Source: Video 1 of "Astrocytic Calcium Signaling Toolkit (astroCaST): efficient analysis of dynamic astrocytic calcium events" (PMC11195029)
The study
The authors present open-source Python software that takes fluorescence recordings of astrocytes through motion correction, denoising, background subtraction, event detection and analysis. It finds events from active pixels and does not assign them to individual cells.

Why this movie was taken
The file has no caption. The text mentions one example video, about event detection; it also cites supplementary material for comparing data with and without background subtraction. Which one this is remains unsure. It is probably the authors' own recording: an acute mouse brainstem slice with the preBötzinger complex, astrocytes expressing GCaMP6f (Aldh1l1-Cre x Ai148D; brighter when calcium rises), one-photon, 20X, 8 Hz. Two square panels seem to show the same field in false colour (dark purple low, yellow high): left, fluorescence; right, apparently a background-subtracted version. No labels, clock or scale bar; the playback-to-real-time ratio is not stated. No treatment is mentioned.

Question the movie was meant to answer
Where and when does astrocyte fluorescence change in this field, and how do such changes appear in each panel?

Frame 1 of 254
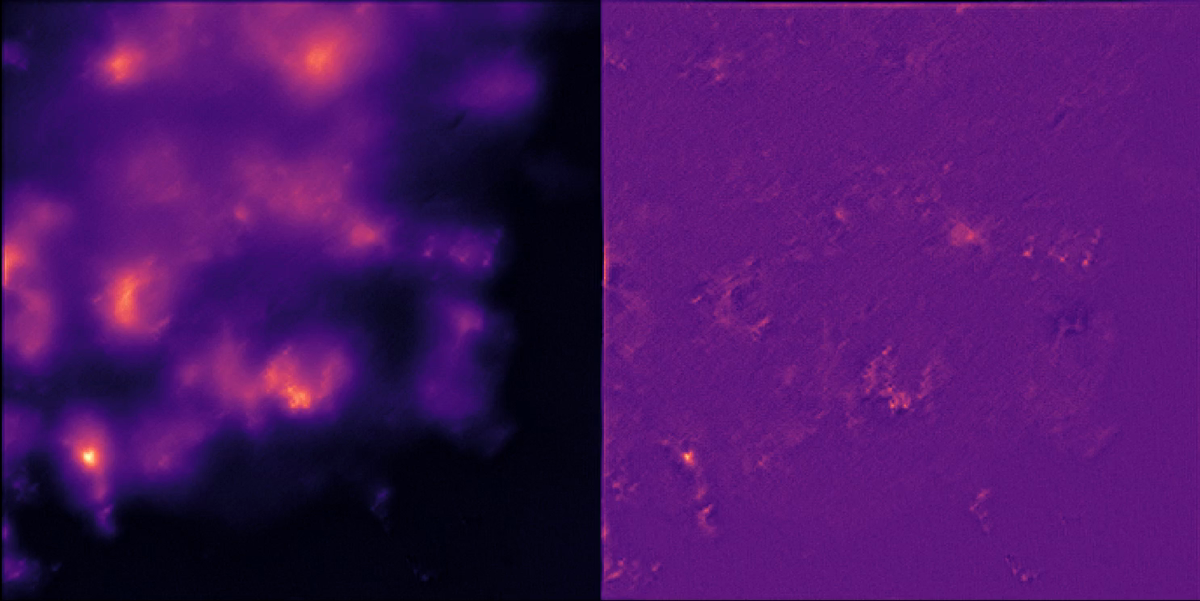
These are probably astrocytes in a mouse brainstem slice containing the preBötzinger complex, the network that generates inspiratory rhythm, and they carry the calcium indicator GCaMP6f. Each astrocyte has a soma, a few main branches and a spongy mass of fine processes that wrap synapses and vessels. In other work, astrocyte calcium rises when transmitters such as ATP, glutamate or noradrenaline act on G-protein-coupled receptors and IP3 releases calcium from the endoplasmic reticulum. Entry across the membrane adds smaller, local signals in the processes. Such events usually last seconds, and they may stay in one process or spread through the cell and, sometimes, to its neighbours. With no treatment mentioned, the movie probably follows spontaneous activity.

At this moment GCaMP fluorescence is uneven: several cell-sized patches are bright, with compact cores inside broad halos, while one flank of the tissue is nearly dark. Out-of-focus cells probably supply much of the halo, since one-photon light excites the whole depth. Background subtraction removes it and leaves branched, granular clusters consistent with processes, plus one small intense spot that may be a soma or a local calcium elevation. A single frame cannot separate high calcium from dense indicator; only change over time will.

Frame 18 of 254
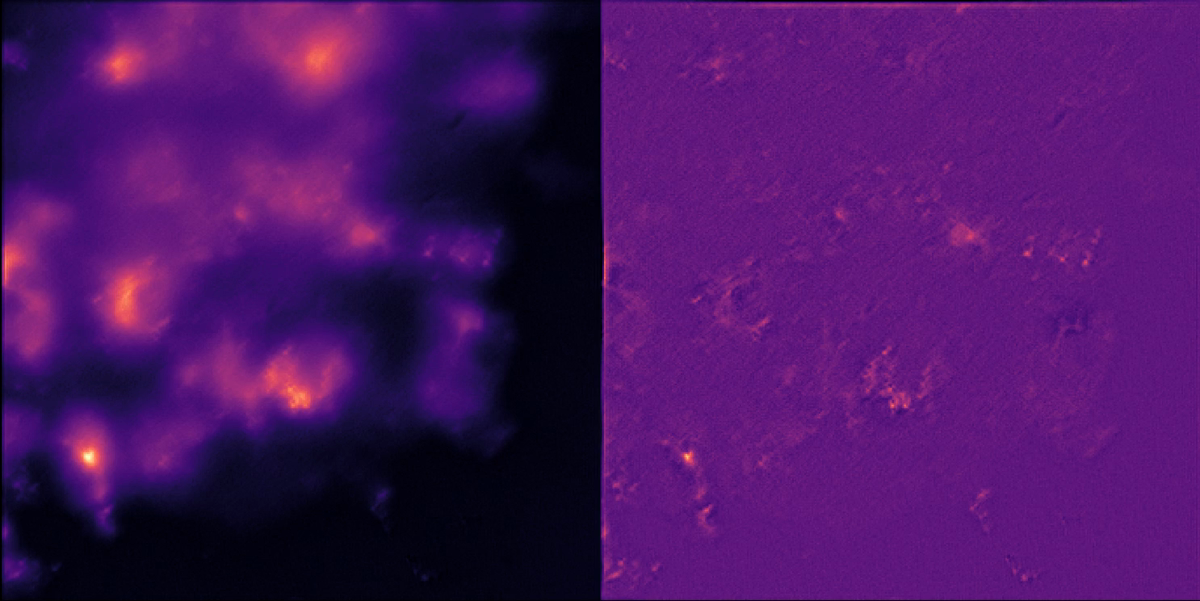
The movie gives no information about astrocyte calcium over this interval, because it appears to hold one image. No patch of GCaMP fluorescence rises, fades or spreads, and even the fine grain of the subtracted panel, which should change with every new exposure, stays the same. The stillness is therefore not a quiet baseline, and no length of rest can be read from it.

The one moment shown still says where signal is present. A compact soma-like patch in the central tissue, with a smaller spot nearby, is bright in both panels, the small intense spot is brighter still, and the soma-like patch near the dark flank is darker than its surroundings after subtraction. Each could be calcium caught part-way through an event or simply the local amount of indicator. The granular clusters of probable processes carry signal as well, so brightness after subtraction is not by itself evidence of an event.

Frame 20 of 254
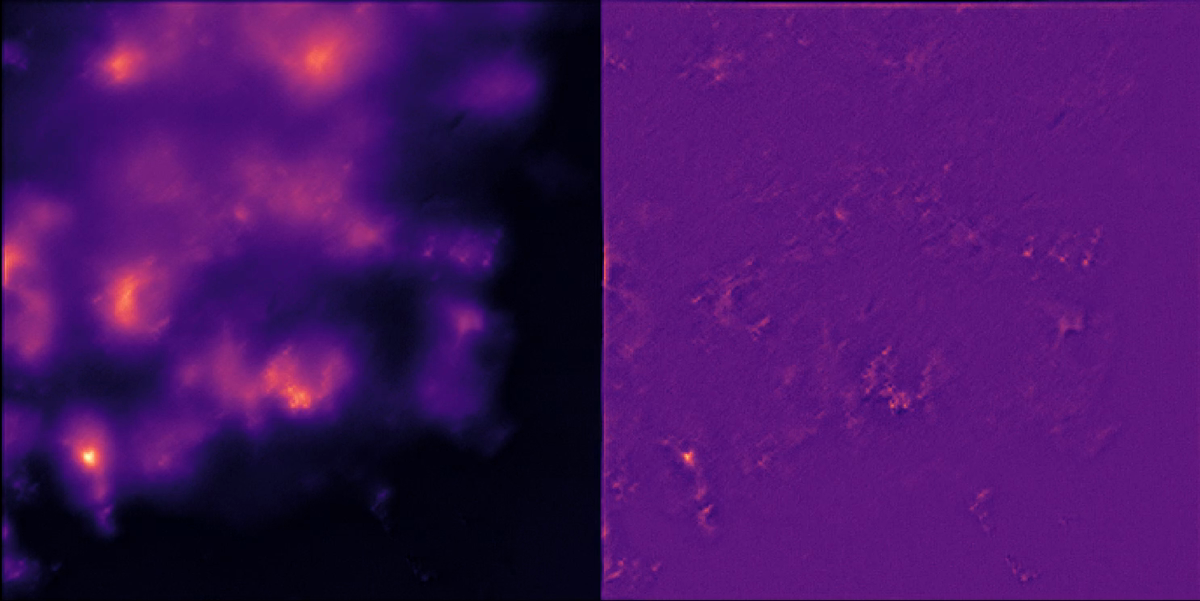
Calcium is probably falling in the central soma-like astrocyte and rising in another near the dark flank as the recording starts to move. The two panels give different sizes for the fall. In plain GCaMP6f fluorescence the central patch loses only about a tenth of its local level in this step and remains visible; after subtraction it almost disappears. The granular cluster and much of the field also drop after subtraction, so the background estimate is shifting everywhere, and the sudden subtracted loss exaggerates what the cell did. A modest fall fits calcium being returned to the endoplasmic reticulum or pumped out of the cell.

The soma-like cell near the dark flank changes the other way. It brightens by several per cent in plain fluorescence while the tissue around it dims slightly, and turns from darker than its surroundings to brighter after subtraction, so this rise is better supported. Opposite changes argue against lamp flicker, and no front is seen between the cells. The intense spot shows little change.

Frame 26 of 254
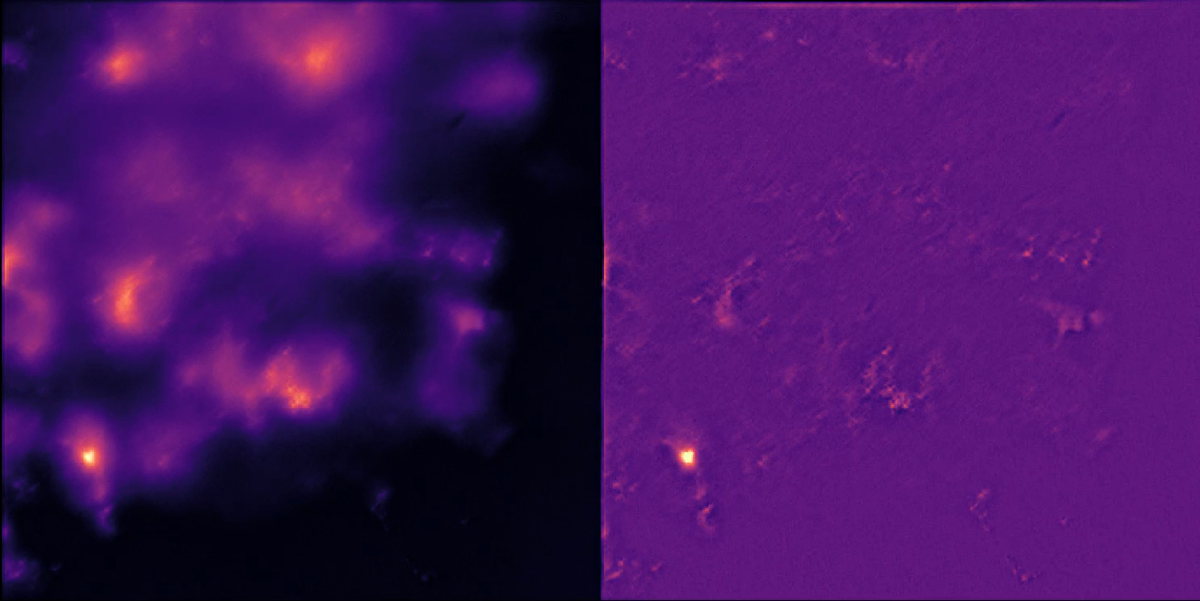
Calcium is rising in the small intense spot, probably a soma or thick process. After subtraction its GCaMP6f signal brightens and widens step by step over these frames, while in plain fluorescence the core gains only slightly against a tissue that is itself dimming a little. The spot therefore holds a changing calcium signal on top of a bright resting level. A smooth, local climb fits IP3-driven release from the endoplasmic reticulum, where calcium promotes further opening of the IP3 receptors, although entry across the membrane could look the same. The string of probable processes beside it does not brighten.

The central soma-like astrocyte continues to clear its calcium, fading gradually in plain fluorescence, and the smaller spot near it fades too. The soma-like cell near the dark flank brightens to about frame 23 and then levels off, a small event already near its top. In the cell far from that flank, subtracted signal shifts from scattered processes to a compact core. Some sites fall while others rise, so the changes look local rather than like one shared wave.

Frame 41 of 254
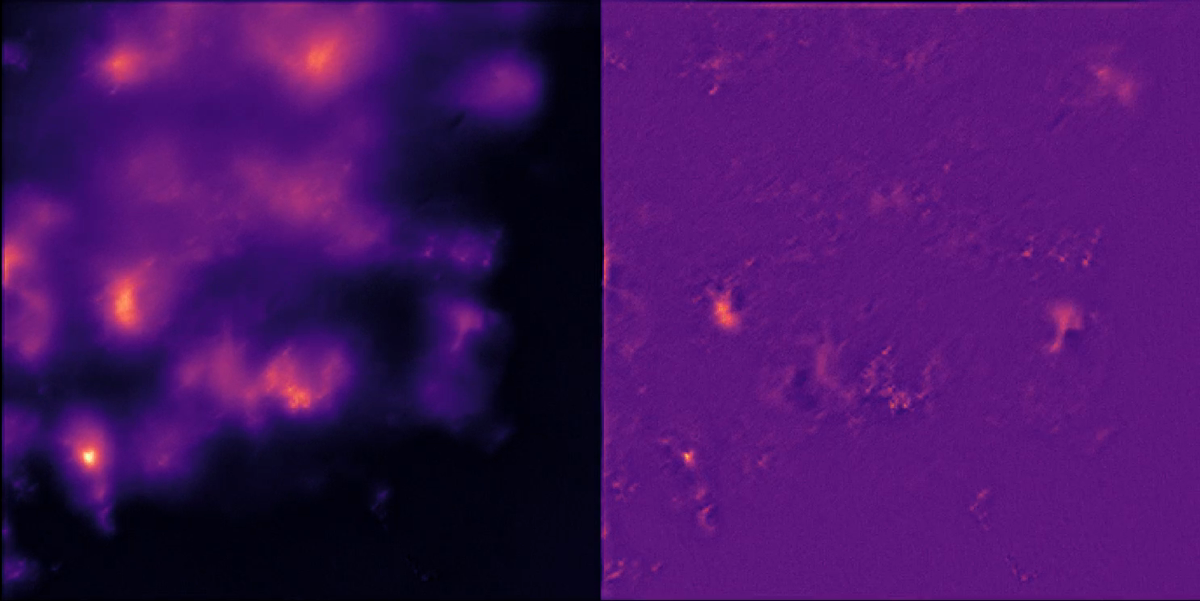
Calcium signals are passing through their cycles in several astrocytes, and the two panels date them differently. In the intense spot the subtracted GCaMP6f signal stays high to about frame 33, a short extension lights beside it around frames 28 to 30, suggesting brief spread into a process, and then both shrink. In plain fluorescence the core peaks near frame 33 and has lost only a little by 41, so its calcium is falling slowly; subtraction shortens the event.

The same holds for the cell far from the dark flank. Its compact, two-lobed signal peaks near frame 38 and weakens after subtraction, but its plain core is still near its maximum. A diffuse patch grows slowly beside the steady granular cluster.

The soma-like cell near the flank lets its first small event subside by about frame 38, then brightens abruptly at 40 to 41 as its process fills. A diffuse cell further along that flank seems to rise with it after subtraction, but in plain fluorescence it has been climbing since about frame 23. The two are therefore not synchronous, and no travelling front links them.

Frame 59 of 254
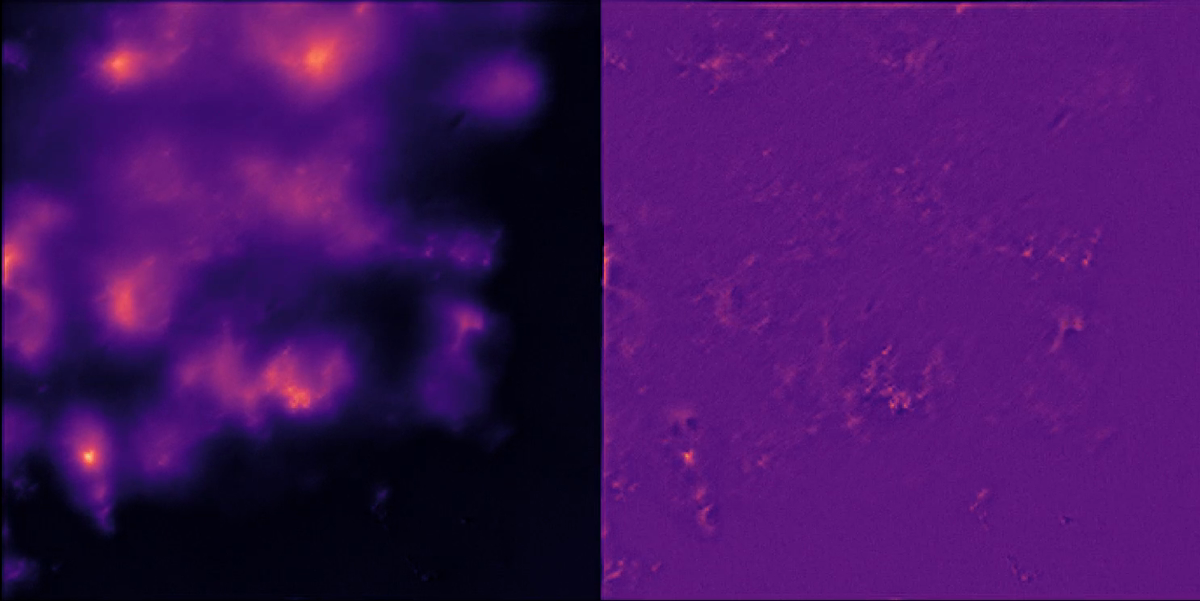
The soma-like astrocyte near the dark flank completes a calcium event involving soma and process. Subtracted GCaMP6f signal climbs steeply, peaks in both around frames 47 to 48, then fades over about ten frames. In plain fluorescence the compartments separate: the process peaks near 47 and has lost half its rise by about 54, while the soma stays high to about 53 and reaches the same point near 59. The fast rise fits regenerative IP3-receptor release; the earlier fall in the process may reflect its larger membrane area per volume, though local indicator and focus could contribute.

The diffuse cell further along that flank fades after subtraction by about frame 51 but stays high in plain fluorescence throughout, so its calcium has probably not fallen and the subtraction has absorbed a sustained rise. The two-lobed cell does dim in both panels.

Two brief local events also appear. The string of probable processes below the intense spot, silent during that spot's own event, brightens to a peak near frame 52 and fades, so it can be active independently. A small site at the tissue edge of the field flares at about the same time. The granular cluster does not respond.

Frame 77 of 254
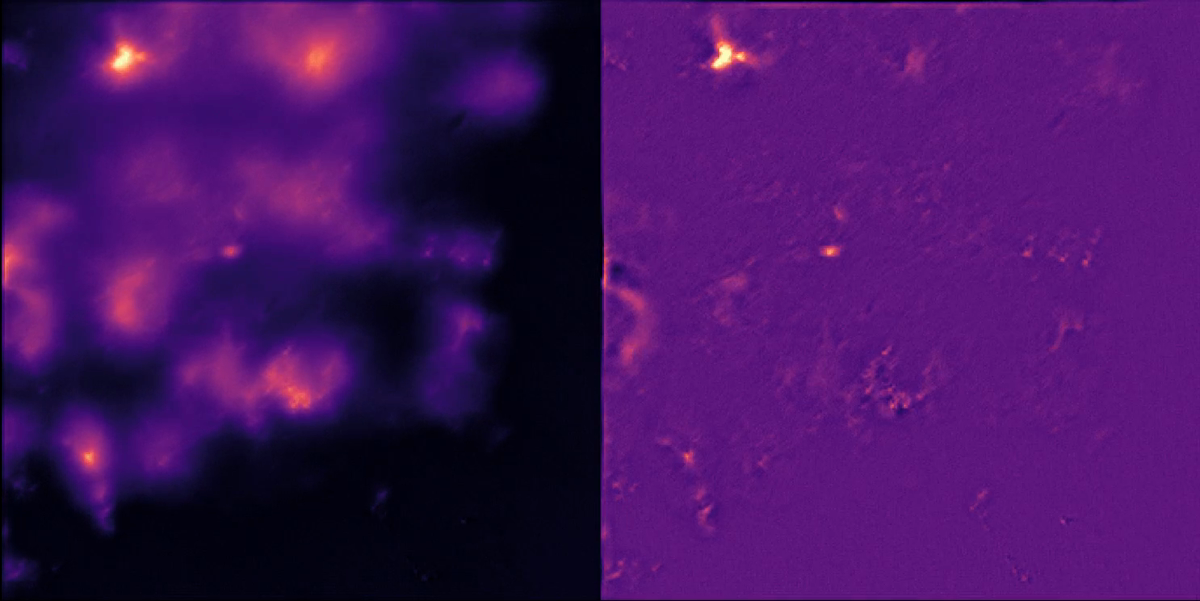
Calcium starts in processes and then takes over a whole astrocyte. In the cell far from the dark flank, one branch brightens after subtraction from about frame 72, while the soma only starts upward; the soma then jumps between frames 75 and 77 and the other branch follows. This order fits release beginning in a process and becoming cell-wide; in mouse cortex, astrocyte signals reached the soma once about 23% of the arbor was active, and the cell-wide surge needed type-2 IP3 receptors [PMC11649242].

Near the dark flank, the process of the soma-like cell rises again from about frame 60, peaks near 66 and fades by 77, while its soma keeps dimming. The process can therefore fire without its soma.

In the central tissue a compact GCaMP6f spot appears at frame 62, is intense by 65 and is declining but still lit at 77. A second spot, at the place of the smaller spot lit in the opening image, peaks near 73. Both are probably microdomains, with no visible bridge. At the tissue edge a curved band, perhaps a large process or endfoot, builds slowly. The granular cluster stays nearly steady.

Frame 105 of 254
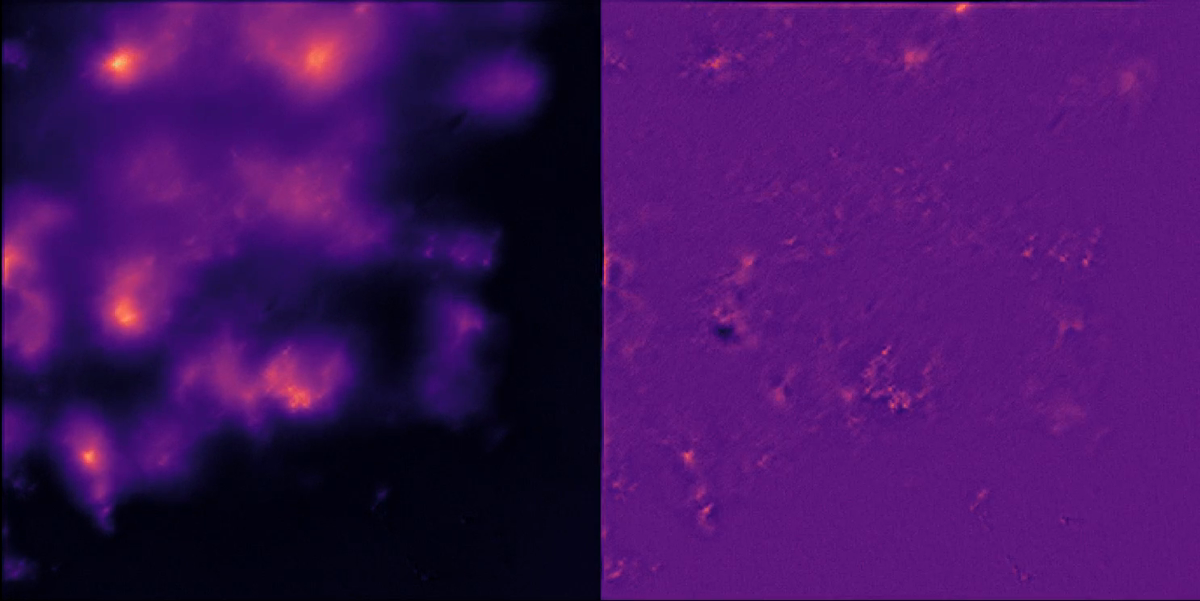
The strongly activated astrocyte is highest at about frames 83 to 88, then winds down. Its branches lose plain GCaMP6f fluorescence first, by about frames 94 to 96, and its soma by about 102, although the soma is close to the top of the display range and its true peak time is hidden. The subtracted signal collapses sooner, by frames 91 to 96, with a dark surround, so subtraction absorbs a sustained rise and understates how long calcium stays raised.

The two-lobed astrocyte shows this more plainly. After its earlier event its core brightens again from about frame 77 to 105 in plain fluorescence, yet after subtraction it becomes a dark pit. Calcium is probably rising there.

The curved band fades after about frame 86 from one end to the other. The soma-like cell near the dark flank fires again, highest around frames 91 to 96, weakly and almost wholly in the soma, the reverse of its process-only event before, so its compartments are only loosely coupled. The tissue-edge site flares a second time near 84, the central microdomain fades to a trace by about 100, and the intense spot, after a long decline, begins to climb from about 96.

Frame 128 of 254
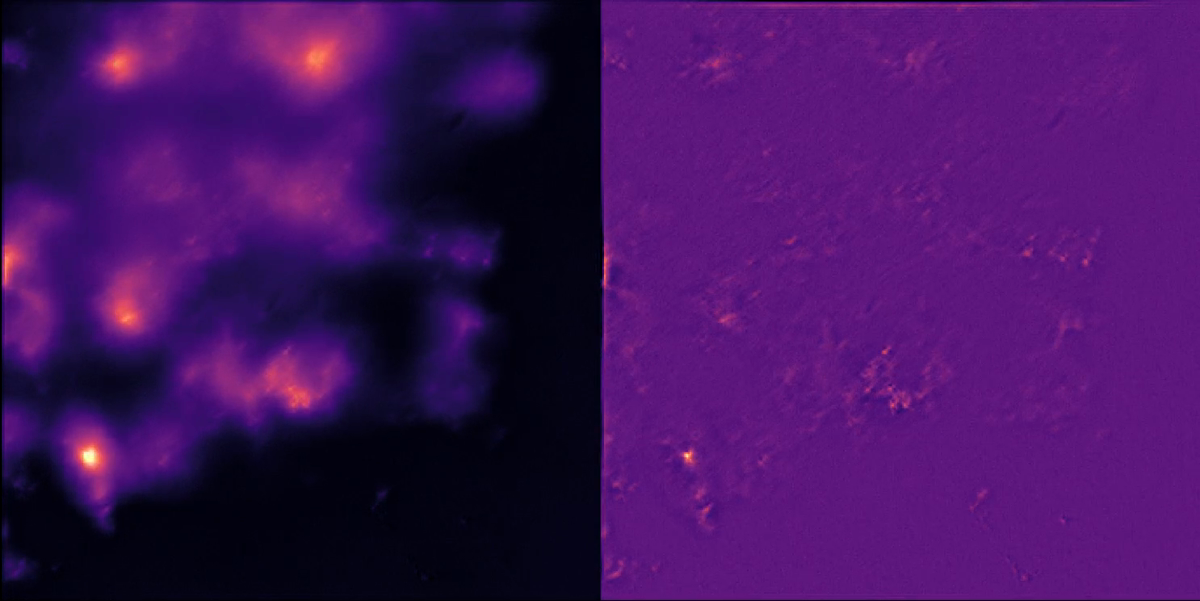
Calcium builds up steadily in the intense spot, probably a soma, in a second, slower event that began shortly before this interval. In plain GCaMP6f fluorescence its core rises step by step until it is brighter than in the first event, yet after subtraction it recovers only a fraction of the earlier signal. Subtraction therefore favours fast changes and nearly hides this slow one. Release from the endoplasmic reticulum, or entry across the membrane, is probably outpacing the pumps. The adjoining string of processes gains slightly in plain fluorescence late on, most at the end nearest the spot and hardly at all after subtraction, which fits light spilling from the bright core better than spread of calcium.

The two-lobed astrocyte does the reverse: its core dims modestly in plain fluorescence by about frame 113, while its dark pit fills after subtraction. Calcium is probably falling part of the way back there.

The small site at the tissue edge flares again around frame 109, its third event after about 52 and 84, so one small compartment can be activated repeatedly. A diffuse patch near another edge appears around frames 113 to 120, then fades. No front links these sites.

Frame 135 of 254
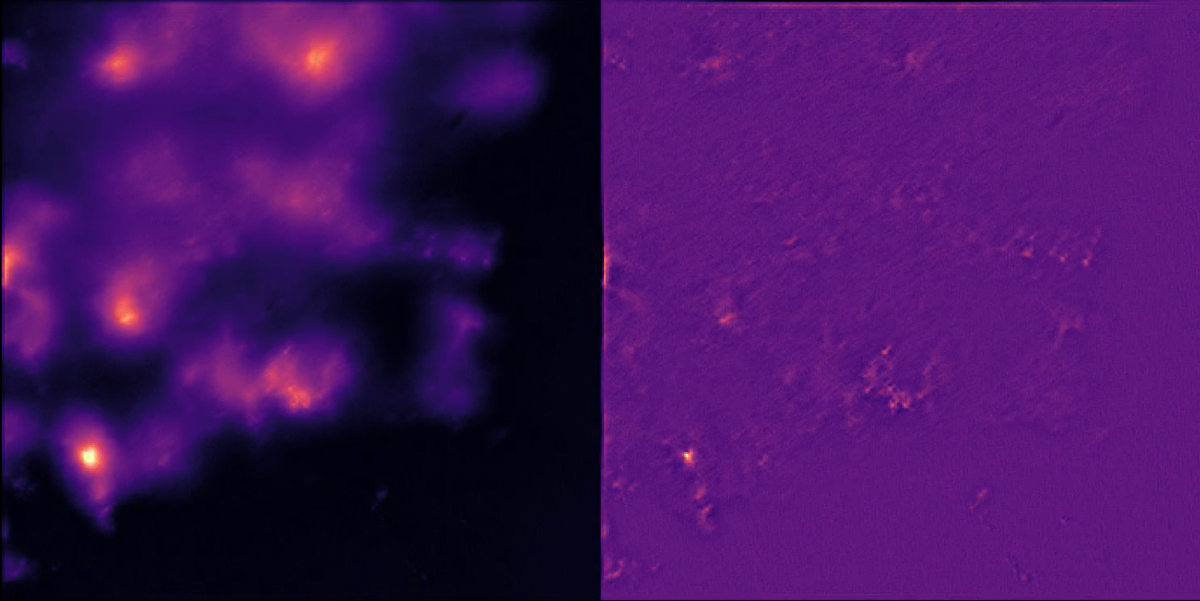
The intense spot, probably a soma, has reached a plateau in its second event. Its GCaMP6f core stays the brightest site in the tissue in plain fluorescence but no longer climbs, and the subtracted signal also holds. Calcium entering the cytosol, whether from the endoplasmic reticulum or across the membrane, is probably now roughly balanced by SERCA and membrane pumps. The centre of the spot is at the top of the display range, so a further small rise could be hidden. The adjoining string of probable processes does not brighten further, so the signal remains confined to the core.

The two-lobed astrocyte brightens by a few per cent over the last frames, too little and too late to say whether a new event is starting. The other astrocytes are quiet: the granular cluster, the soma-like cell near the dark flank and the fine bright points along that flank show no event. This lull fits sporadic activity in individual cells, with no sign that the sustained signal in one cell is recruiting its neighbours.

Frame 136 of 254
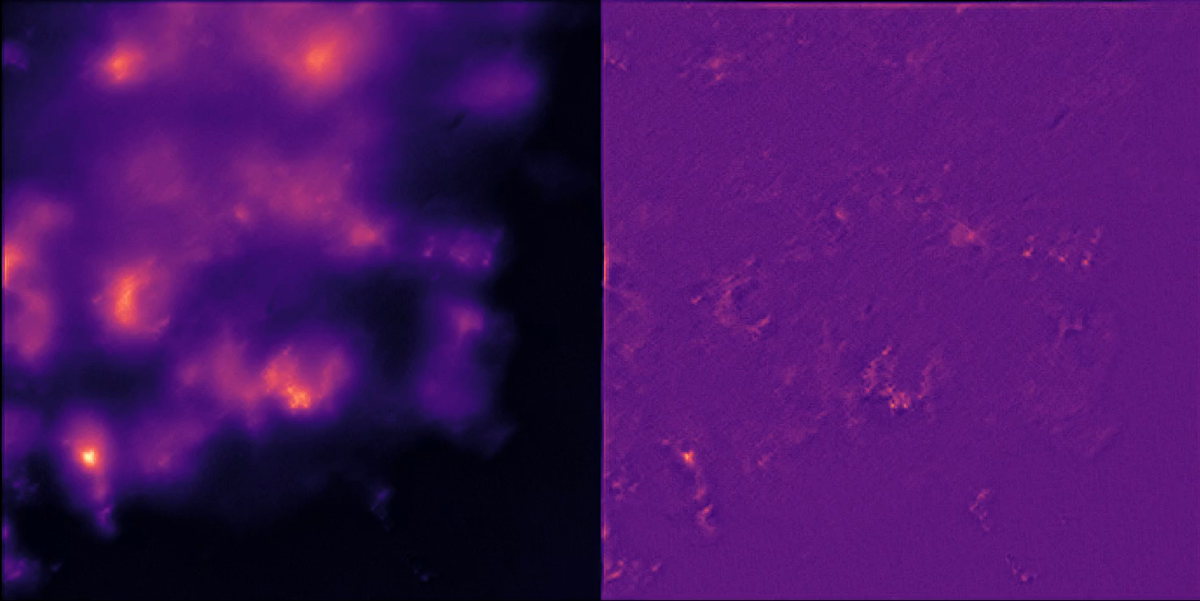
The astrocytes have most likely not changed state together here; the recording has returned to its beginning. Within one frame step the whole tissue resumes the pattern of the opening image. The central soma-like patch with its fine radiating processes and the smaller spot nearby are bright again, the intense spot falls back to its opening level, and the two-lobed astrocyte exchanges its compact subtracted core for a ring of branched processes. One biological process would have to raise some cells, lower others and restore every earlier level at once, including a fall faster than GCaMP6f usually decays, so these changes are not evidence of synchrony.

Plain fluorescence also rises across almost the whole field, the granular cluster included, by about a fifth. It had been sinking smoothly, fastest at first, since the image began to move. That course fits bleaching of GCaMP6f, or drifting illumination, being reset by the restart; a shared calcium rise is not needed to explain it.

